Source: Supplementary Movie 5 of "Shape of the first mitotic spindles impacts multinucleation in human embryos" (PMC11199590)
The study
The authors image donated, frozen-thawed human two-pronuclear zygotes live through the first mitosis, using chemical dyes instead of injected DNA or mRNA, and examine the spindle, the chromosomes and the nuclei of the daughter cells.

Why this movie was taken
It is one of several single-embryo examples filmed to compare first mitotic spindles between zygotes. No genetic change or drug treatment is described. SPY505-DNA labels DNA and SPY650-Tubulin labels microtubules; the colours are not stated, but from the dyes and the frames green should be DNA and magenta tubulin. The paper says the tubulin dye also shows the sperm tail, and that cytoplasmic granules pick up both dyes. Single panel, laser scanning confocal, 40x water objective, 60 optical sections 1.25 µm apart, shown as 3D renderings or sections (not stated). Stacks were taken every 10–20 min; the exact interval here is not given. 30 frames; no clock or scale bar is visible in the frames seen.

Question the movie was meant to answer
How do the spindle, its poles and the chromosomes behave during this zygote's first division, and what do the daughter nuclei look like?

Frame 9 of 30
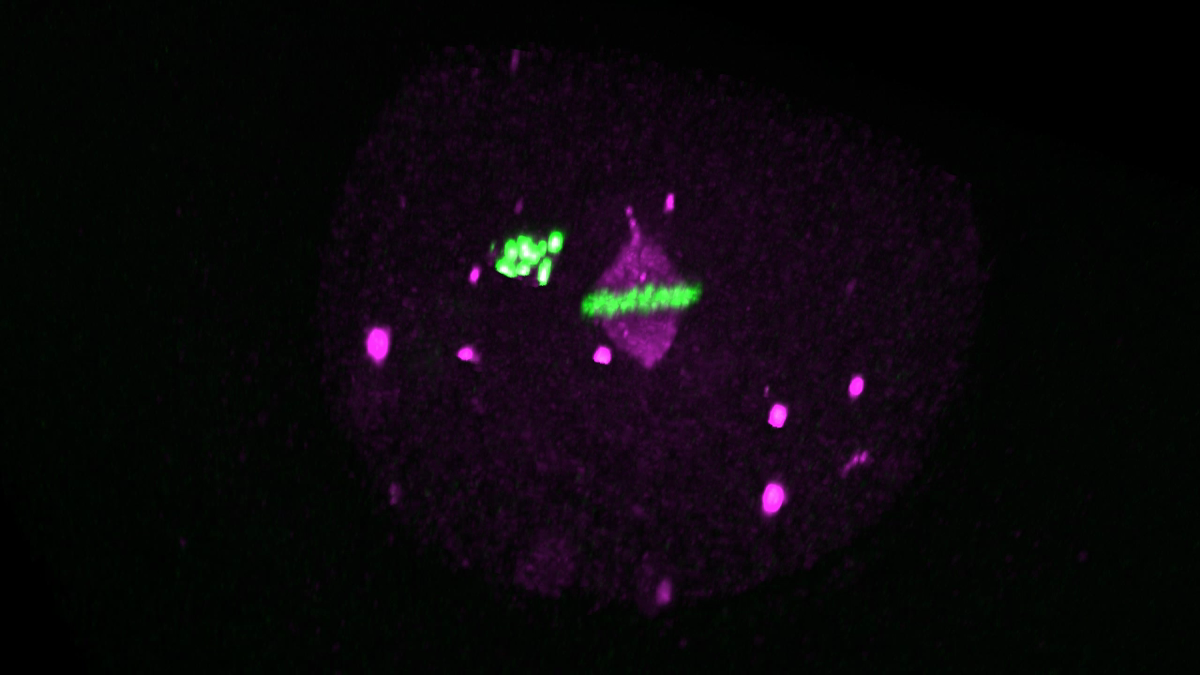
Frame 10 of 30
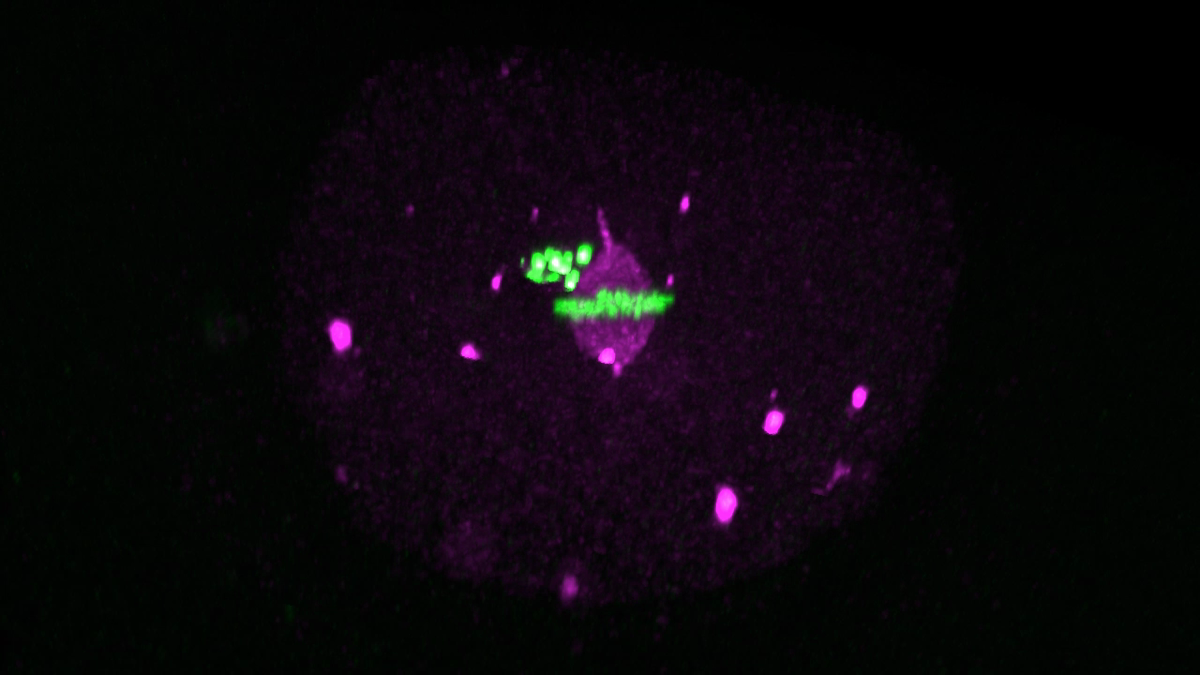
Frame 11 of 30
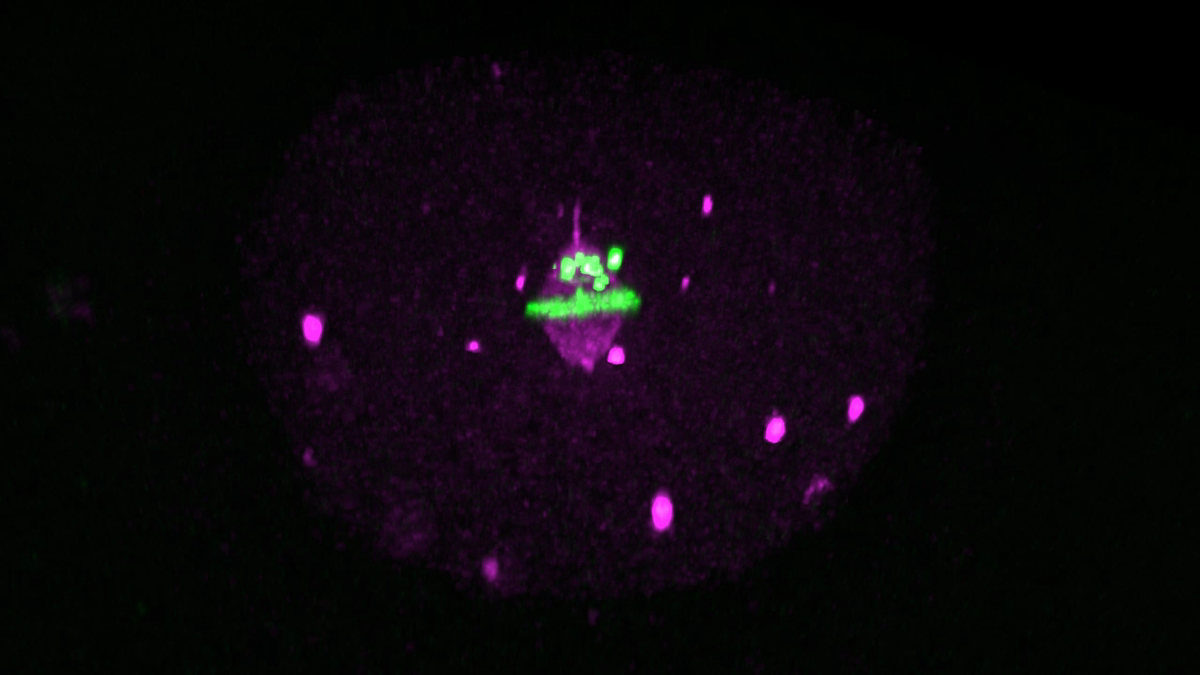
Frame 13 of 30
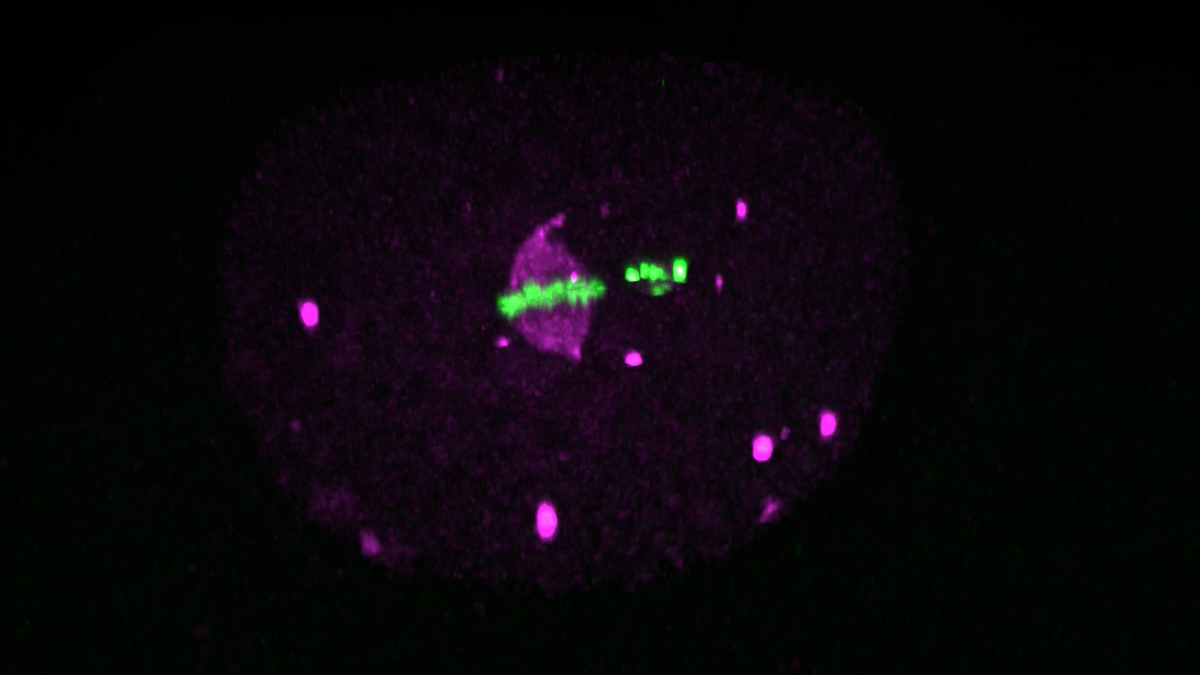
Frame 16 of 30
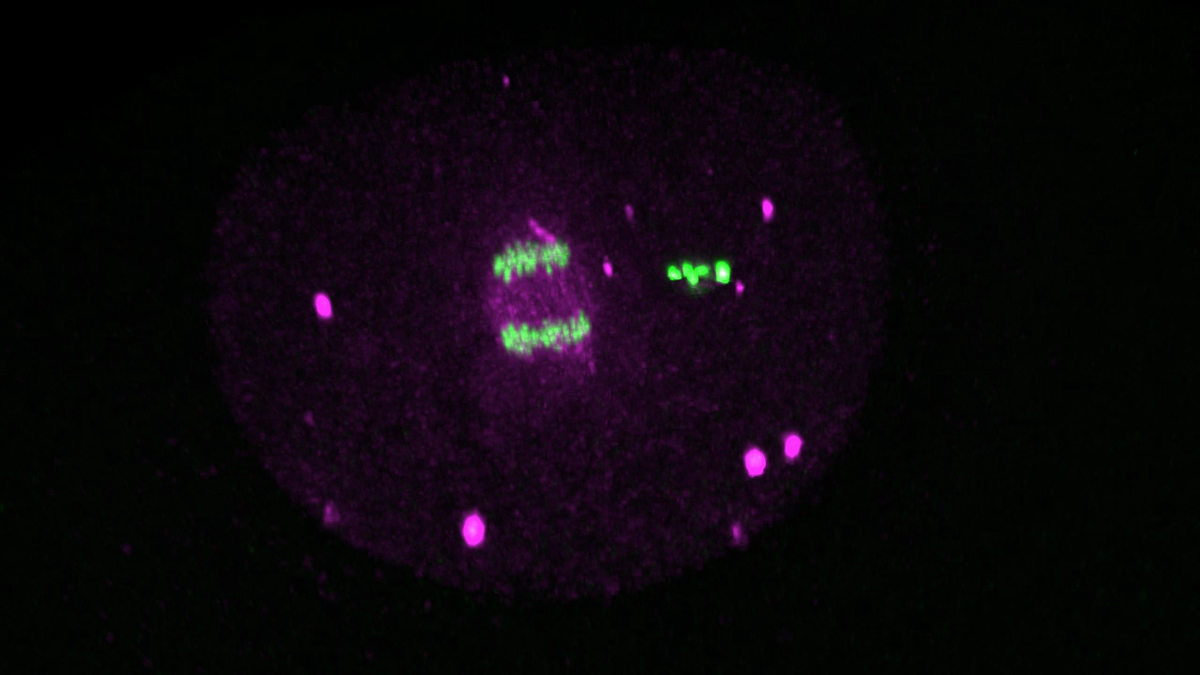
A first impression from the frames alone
The pole's apparent loss of focus may be a ridge-shaped pole turning into profile. The notes say this pole narrowed to a tip, then lost focus before anaphase. Over the same frames (6-14) the polar body slides across the spindle from one side to the other while a deep granule moves the opposite way, so the cell is rolling roughly around the spindle's long axis. The tip drifts toward one corner in the same direction as the polar body, and the strand at the other pole swings that way too. A plate turning about its own axis would stay edge-on, as seen. A wedge or double pole would look pointed end-on and flat from the side, so this pole may have been split or broad throughout metaphase. The narrowing between frames 5 and 6 came with little rolling and is probably real. This matters because pole shape is the feature being compared between zygotes.

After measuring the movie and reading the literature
Spindle pole really splits; egg also rolls
In this one fertilised egg, which rolls by about 60 degrees during filming, the paper's own near-matched views show one spindle end going from a single point to two, so its loss of focus is not just a ridge turning into view.

The question was whether the lower spindle pole of this human zygote really lost focus in metaphase, or was always a ridge that a rolling cell turned into profile. One test is missing: nothing inside the spindle shows whether it turns with the cytoplasm, and only rendered frames are available. All that follows concerns one embryo.

The roll is real. Eleven landmarks and the plate centre, tracked through frames 6-16, fit one rigid body that turns 63 degrees between frames 7 and 14 about an axis close to the spindle's; dropping any landmark leaves 60-65 degrees. Over frames 13-15 the lower tip moves off the axis to +14, +18 and +26 pixels and the sperm-tail strand swings the same way. So the first reader was right that the movie alone mixes shape with viewpoint. Against a loss of focus, the pole's width in the movie does not grow up to frame 14 and is only a little larger in frame 15, while the same measure sees broadening in the bilateral-defocus movie.

The deciding evidence is the paper's Fig. 3a, which shows this embryo at 0:40, 1:50 and 2:10. Fitting the surrounding granules to the 3D model gives viewing azimuths of 18, 22 and 16 degrees, robust to reading noise of 10 pixels and to leaving out any granule, whereas the movie's view has moved to -62 degrees by frame 14. Forcing that view on the panels fits much worse. The panels are therefore nearly matched for roll. In them the pole is a single tip, then two prongs about 9 and then 12 micrometres apart (by hand). A pair of prongs fixed in the cytoplasm should span 31-67 pixels at frame 7; the tip there is single and about 17 wide. One granule expected at the panel edge is missing at 1:50 and 2:10, so the match is close, not perfect.

I infer that the pole did split, as the authors state, and that the movie's late view, about 85 degrees from the figure's, understates it. The fixed-ridge reading is not supported. A spindle that stayed still while the cytoplasm turned around it remains possible (about 7-8%). Why the pole splits was not tested.

The defocusing is already reported, and a reviewer raised defocusing along z. Broad poles with off-centre centrosomes are known in bovine zygotes (PMC8563290). What is added is a viewpoint check on this movie, not a new result.

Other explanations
1. Fixed ridge or double pole turned into profile by roll (the reader's reading), about 4%. For: roll is real and coincides with the tip drift. Against: 3 of 3 near-matched panels show one tip, then two.
2. Broad pole on a spindle that stayed still while the cytoplasm turned around it, about 8%. It fits the figure as well as the movie: seen end-on in the movie, and the figure view at 0:40 is only about 19 deg off end-on. Against: needs about 63 deg of exact counter-rotation; the strand's lean changes in the sense expected if it rolls with the cell, weak because the tail bends and shortens.
3. Display, focus or granule overlap, about 3%. A granule overlies the pole in f10-11 but not in the figure panels.
Not a rival: real splitting, with roll setting how much of it the movie shows; this is part of the main explanation.

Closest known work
PMC11199590 (source; passages opened): same embryo and same pole defocusing; the roll is not reported in what I read. Nearest other paper opened, PMC8563290 (passages opened): bovine zygotes' fused dual spindles have broad poles and off-centre, weakly attached centrosomes; similar pole shape, different species, no single-to-split change tested under roll. What is left as new: only the roll measurement and the viewpoint check on this movie. Not opened, abstract only: PMC9643329 (errors in the first human mitosis), PMC10107647 (3D registration tool for rotated samples).

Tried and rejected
A perspective-camera version of the 3D fit timed out; a no-perspective model was used. Pole widths in f10-12 rejected (granule or polar body in the mask, wrong plate angle). Sperm-tail lean as a measure of spindle spin: inconclusive. Depth sign could not be fixed (mirror solution). Polar-body roll in other movies not solved.

